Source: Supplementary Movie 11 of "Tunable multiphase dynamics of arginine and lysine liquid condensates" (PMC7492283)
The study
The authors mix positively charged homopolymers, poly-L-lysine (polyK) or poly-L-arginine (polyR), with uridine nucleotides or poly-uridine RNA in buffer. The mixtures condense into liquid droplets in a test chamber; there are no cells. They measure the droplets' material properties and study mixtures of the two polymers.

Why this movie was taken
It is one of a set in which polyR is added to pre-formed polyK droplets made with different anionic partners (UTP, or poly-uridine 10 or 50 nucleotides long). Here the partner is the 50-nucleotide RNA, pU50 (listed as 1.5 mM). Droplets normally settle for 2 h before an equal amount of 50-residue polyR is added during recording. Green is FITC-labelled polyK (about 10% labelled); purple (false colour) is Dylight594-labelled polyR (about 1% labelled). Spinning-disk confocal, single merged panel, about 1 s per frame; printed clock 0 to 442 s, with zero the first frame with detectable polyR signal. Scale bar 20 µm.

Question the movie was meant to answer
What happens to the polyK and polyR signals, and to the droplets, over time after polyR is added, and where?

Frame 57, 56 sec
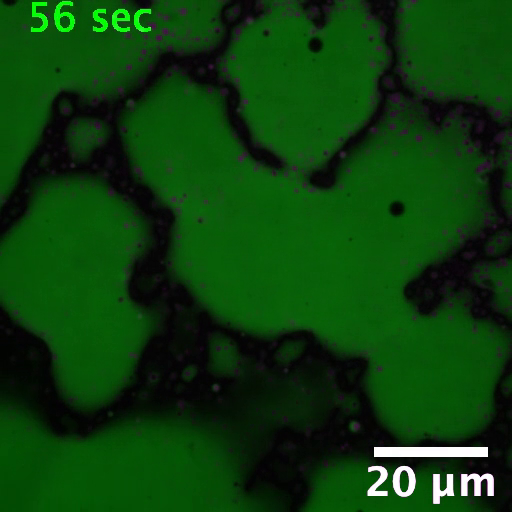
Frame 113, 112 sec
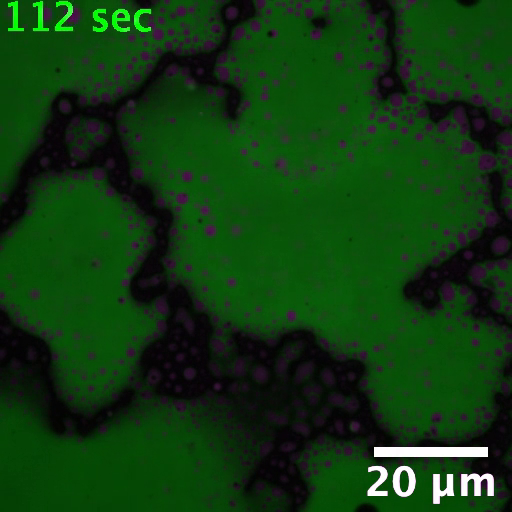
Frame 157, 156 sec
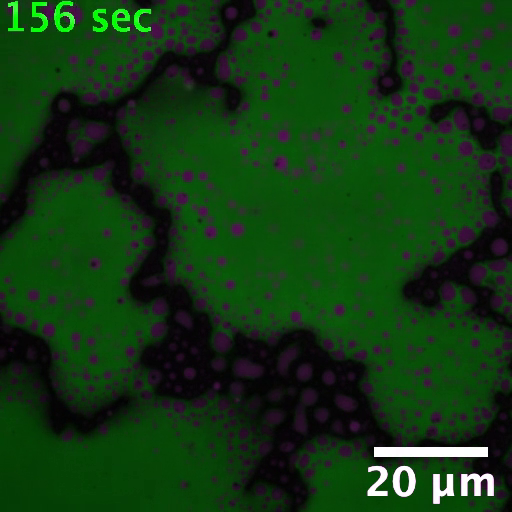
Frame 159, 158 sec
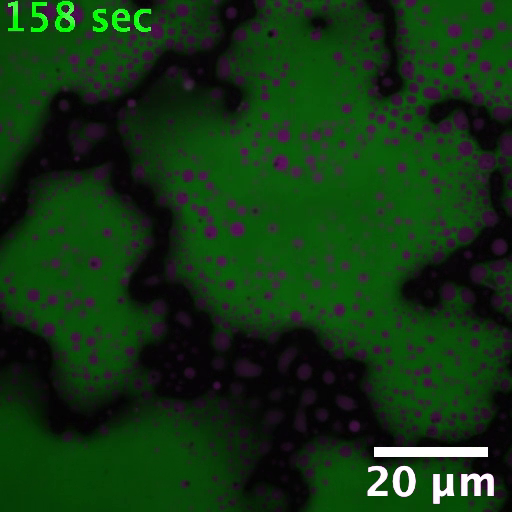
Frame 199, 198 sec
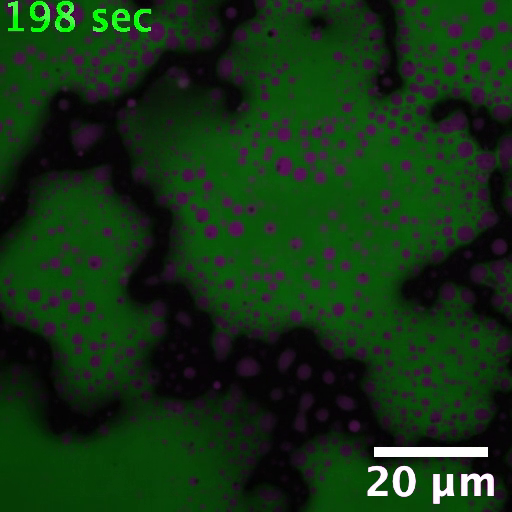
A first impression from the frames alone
Burst of polyK body mergers, then a near-complete arrest although only narrow gaps remain. Frames: bodies that had stayed separate merge repeatedly between about 10 and 56 s, with one last gap zipping mostly by 93 s. For the following 350 s no further large mergers are obvious, and hooked notches and channels a few µm wide keep their shape. Early necks widened in about ten seconds, so the liquid was mobile. Inference: polyR may first lower the barrier to contact or change wetting, and then stabilise outlines once polyR/RNA droplets line the edges and gaps. Mixing flow at addition could explain the burst, but it explains the later arrest less well.

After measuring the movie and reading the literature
Brief droplet merging burst, then few neighbours left
In one recording, after polyarginine reached settled polylysine/RNA droplets, nine mergers happened in about 42 seconds; after that only two close pairs were left and one of them still merged, so the later quiet does not show that merging was blocked.

What could not be tested comes first: there is no buffer-only control, z-stack or second pU50 recording, so the cause of the burst is open and every count below is from one field.

Preformed polyK/pU50 bodies start as irregular islands a few µm apart. The first reader saw a burst of mergers after polyR addition and then an arrest despite narrow gaps. The burst is real; the arrest is not demonstrated.

Outlines at frames 2, 7 and 12 nearly overlap, notches included, although top-left edges stir from frame 8. From frame 13 to 54 nine mergers between large bodies follow. Edge motion peaks at 0.28 of one quadrant's edge and is near zero by frame 53. Bodies are not swept across the field, so simple stirring is not obvious, but satellites may be glued to glass and cannot exclude flow. PolyR is stronger at body edges than in cores while edges move, yet the quadrant with least red moved most.

The later quiet has ordinary ingredients. Pairs within 3.9 µm fall from 15 at frame 10 to two at frame 61 and one at frame 113. Nine of the 15 fused early; one of the two fused later. That is no measurable change in rate. Gap width is not the whole story: the closest pair, 1.34 µm, never fused directly and moved apart instead. Stillness was also the starting state. After frame 200 the focus is elsewhere and green area shrinks there, so only frames 112-157 test arrest.

Armour by polyR/RNA droplets is challenged: the upper gap zips on between lined edges, and the top-right body joins through a purple foam at frame 112. Such droplets may still slow late relaxation.

The best account, about 55%, is that stuck edges let go for a while as polyR arrives, neighbours fuse, and few remain in range. Against it, only 3 of 9 tracked bodies grew noticeably before merging, and sticking to glass is inferred in wells treated with F-127. None of five other movies repeats the pattern: two UTP movies show weak early mergers, and pU10 bodies round and shrink.

The paper pictures the fused outline in Fig. 6b but discusses polyK release and vacuoles. The nearest work opened shows an added protein changing wetting and slowing coalescence in a polylysine/R10 system; glass adhesion is also known to matter. What is left as new is a timed window in one field. I score it low.

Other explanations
1. PolyR/RNA droplets at edges armour the bodies and block fusion (reader's idea; about 12% as main cause). For: droplets line edges by frame 54, polyR-pU50 is >280 Pa.s against 11 for polyK50-pU50 (Table 1), edges are still. Against: one of the two in-range pairs left at frame 61 fused through a droplet foam at 112, and the upper gap zipped on between lined edges; outlines were equally fixed before polyR. Slower late relaxation is not excluded.

2. Mixing flow or pipetting caused the burst (about 20% as main cause). For: addition is the event at t=0; no buffer control; other movies show scene steps at addition. Against: about 10 s of near stillness with red rising; unmerged bodies' centroids moved only a few px; of the 20 satellites printed, most stayed within 0.6 µm, and about seven gave larger shifts, nearly all with poor template matches. Satellites may be glued to glass, so flow above them is possible.

3. Imaging artefact (about 8%). Bleaching and focus steps confound everything after 157, and the frame 34 merger re-splits by threshold at 143 (0.55 µm). This does not explain the burst, plain by eye in a stable plane.

4. Unresolved mix of these (about 5%).

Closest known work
Nearest opened: PMC12232295 (passages): in UTP/polylysine/R10 coacervates, added alpha-synuclein changes interfacial tensions and wetting within minutes and retards coalescence. Same: an added component resets wetting and fusion. Different: a protein, freely floating droplets, no polyR exchange, no release of stuck bodies. PMC7492283 (source; opened): pictures the fused outline without discussing it. PMC11145189 (opened, passages): passivation sets condensate adhesion and spreading on glass, and reduced mobility on anchored surfaces reduces coalescence; no polyR. PMC11053090 (opened, passages): additives alter condensate surface charge; coverslip passivated against wetting; no merger burst. Not opened, leads only: PMC8758715 (interfacial clusters), PMC8811844 (arrested coalescence of FUS), PMC11736840 (destabilisation then arrested coalescence of emulsions). Left as new: only the timed window of edge release after polyR, in one field.

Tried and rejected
Many narrow gaps left unfused: rejected, one in-range pair after frame 112. Change of fusion rate: not shown, 9 of 15 pairs early against 1 of 2 late. Gap width alone as predictor: rejected, the closest pair stayed separate. Armour: one late fusion went through lined edges. Flow: little support but not excluded. General swelling before merging: rejected, 3 of 9 bodies. Edge release as rounding in pU10: circularity 0.885 to 0.916 only as bodies shrink, not a clean repeat. Local polyR timing against edge motion: no clear order. Discarded as artefact: merger lists for UTP movies after about 50 s (bright dilute polyK) and pU10 calls at frames 3-10 (refocusing).

